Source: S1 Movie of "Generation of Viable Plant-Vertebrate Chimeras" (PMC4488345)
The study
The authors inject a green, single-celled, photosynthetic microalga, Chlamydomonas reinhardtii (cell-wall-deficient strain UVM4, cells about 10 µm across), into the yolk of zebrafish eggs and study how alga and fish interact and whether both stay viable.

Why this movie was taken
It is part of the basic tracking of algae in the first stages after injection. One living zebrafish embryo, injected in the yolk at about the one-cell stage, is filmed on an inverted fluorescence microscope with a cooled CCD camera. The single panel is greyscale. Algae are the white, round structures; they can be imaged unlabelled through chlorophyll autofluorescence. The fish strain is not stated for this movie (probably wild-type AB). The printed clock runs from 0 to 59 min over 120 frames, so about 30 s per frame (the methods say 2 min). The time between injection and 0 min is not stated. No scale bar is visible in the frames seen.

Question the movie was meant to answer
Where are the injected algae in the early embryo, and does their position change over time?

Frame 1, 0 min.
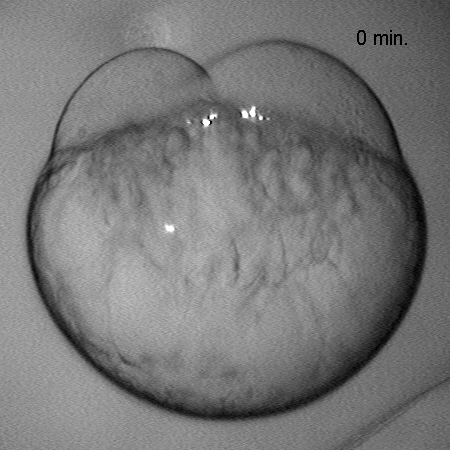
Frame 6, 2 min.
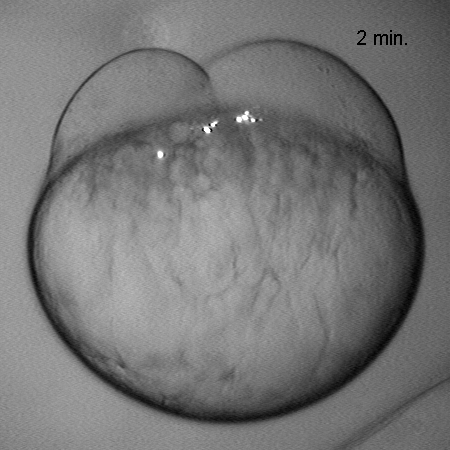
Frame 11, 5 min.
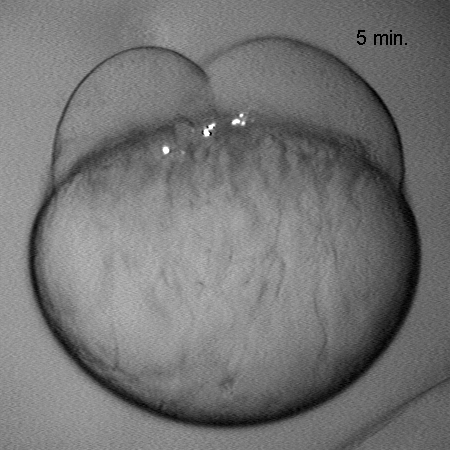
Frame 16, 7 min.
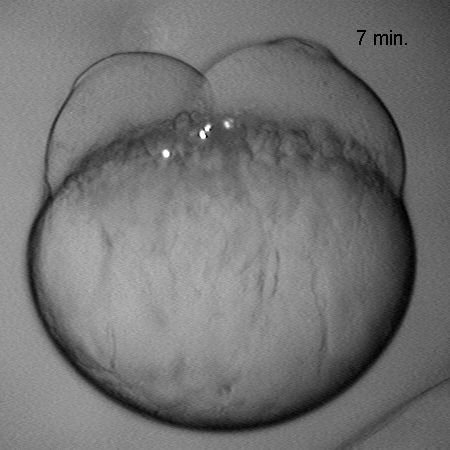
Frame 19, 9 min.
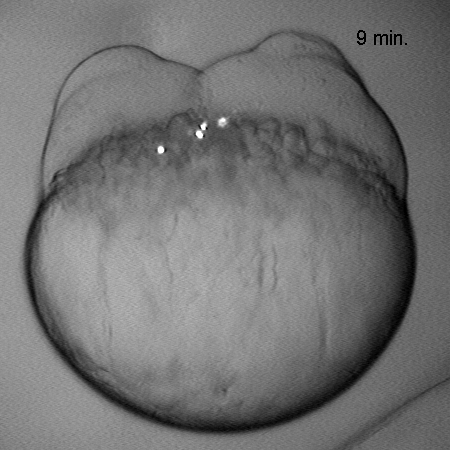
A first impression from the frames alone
One alga rises fast through nearly still yolk, then stops, and a dimmer particle does the same. Seen: the lone alga rises about 130 µm in 2.5 min (assuming a 0.7 mm yolk), peaking near 2 µm/s, while nearby yolk texture moves at no more than about 0.4 µm/s. A dimmer particle follows a parallel path and stops at the same level by about 4 min. The alga also looks dimmer and smaller in transit (frame 4) than before or after. Nothing later in the movie moves this fast. Inference: a narrow stream with a defined end beneath the blastodisc is likely. A relaxing injection track that expels its contents could look the same, and would make this an injection effect rather than normal streaming. The dimming suggests a change of depth or motion blur.

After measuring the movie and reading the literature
Injected algae rise through yolk, then stop
Early in the movie one injected alga, followed by one fainter particle, rises quickly through the fish egg's yolk and stops just beneath the cells; the paper itself prints the alga's rise frame by frame and credits the egg's normal cytoplasmic streaming, which this movie does not test.

What cannot be tested comes first. This is one embryo, with no inert beads, dead algae or marked needle track, and the paper has no other movie. The cause of the movement is therefore inferred.

The movement itself is clear. One bright alga climbs 74 pixels through the yolk of a two-cell embryo in five 30-second steps, speeds up, slows, and halts in the mottled layer under the smaller cell. With an assumed 0.7 mm yolk this is about 130 µm, peaking near 2 µm/s. Image drift is below half a pixel per frame. A fainter particle, first seen a minute later and 10-20 pixels to the right, climbs 81 pixels and stops at the same level. It may or may not be an alga. That makes two of two sustained deep risers. A path search through all 120 frames finds both and no other at the same threshold; a looser threshold adds faint chains along the rim of a dark streak, which look like speckle rather than particles.

The yolk on either side moves by up to about 0.3 µm/s, in mixed directions. The alga's dimming in frame 4 is real and is not motion blur, since the spot shrinks without stretching.

Carriage by normal cytoplasmic streams is the best reading, at about 65%. Zebrafish cytoplasm drains from the yolk to the cells along streamers (PMC11302925), and two particles taking neighbouring paths at different times to one stopping level fit that. But the direct check was mixed. With both particles masked, texture in the alga's lane moved up in one interval, on few usable windows, and then down while the alga was still rising; the fainter particle's lane did not move as a block. Texture at another depth could explain this, and so could a particle moving relative to its surroundings. A relaxing needle track remains the main rival; the staggered starts and the follower's renewed acceleration count against a single recoil but do not exclude it.

The result is already in the source paper. Figure 2C prints this alga every 30 seconds with an arrow on it, including the dim frame, and even shows the second particle, faint and unmarked. The text calls it a fast movement towards the animal pole following cytoplasmic streaming. Its wording places that streaming before the first cleavage, while this movie starts after it. What is left over is a speed, a second particle and a shared stopping level from one embryo, so I score it low.

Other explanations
1. Relaxing injection track expelling contents (about 0.22). For: both particles share one region soon after injection; no other sustained riser was found; downward texture below the alga could be recoil or refill. Against: rises begin apart (the dim particle is first seen 1 min in), and it speeds up in mid-course (14, 11, 19, 18, 11 px per frame). Needle position unknown: not excluded.
2. Buoyancy (about 0.06). Against: both stop below the cells. Orientation to gravity is not stated.
3. Swimming (about 0.05). For: Chlamydomonas can swim, and lane texture does not clearly co-move. Against: smooth paths, and a fainter particle does the same. Viability and flagella are not visible here.
4. Different algae in successive frames, or drift (about 0.02). Against: one bright spot on a smooth track in every frame; drift at most 0.4 px.

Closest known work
Nearest: PMC4488345 (source, opened): same alga, same frames, same streaming explanation. Left over: speed, the second particle, and comparison with nearby yolk.
PMC11302925 (opened at passages): ooplasm travels by streamers from yolk to blastodisc, with a fast phase as axial streamers form at the one-cell stage; endogenous ooplasm and mutants, no tracked foreign particle in the passages read. It cites Fuentes & Fernandez 2010 and Shamipour 2019, which I did not open.
PMC10284390 (opened at passages): ooplasm flow and blastodisc formation in maturing oocytes; earlier stage.
PMC3080389 (opened at passages): cyanobacteria injected at one cell and later found through the embryo; no yolk transport in the passages read.
PMC4813285: not available.

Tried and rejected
Drift, different-alga and motion-blur explanations. First PIV passes were contaminated by the alga or by its mask; a synthetic 12 px strip shift was recovered in 83% of 60 trials, and a check repeated the lanes with noise-filled masks. My earlier census missed the dim particle in most frames, so it could not support "nothing later"; the path search in a check finds both known risers and replaces it. Faint chains beside the right-hand streak in frames 34-48 were checked and not accepted as particles. The brightness drop at frame 20 lies outside the event. Ten searches returned no paper tracking particles in zebrafish yolk streams; the specialist papers were not retrieved, so this absence is weak.

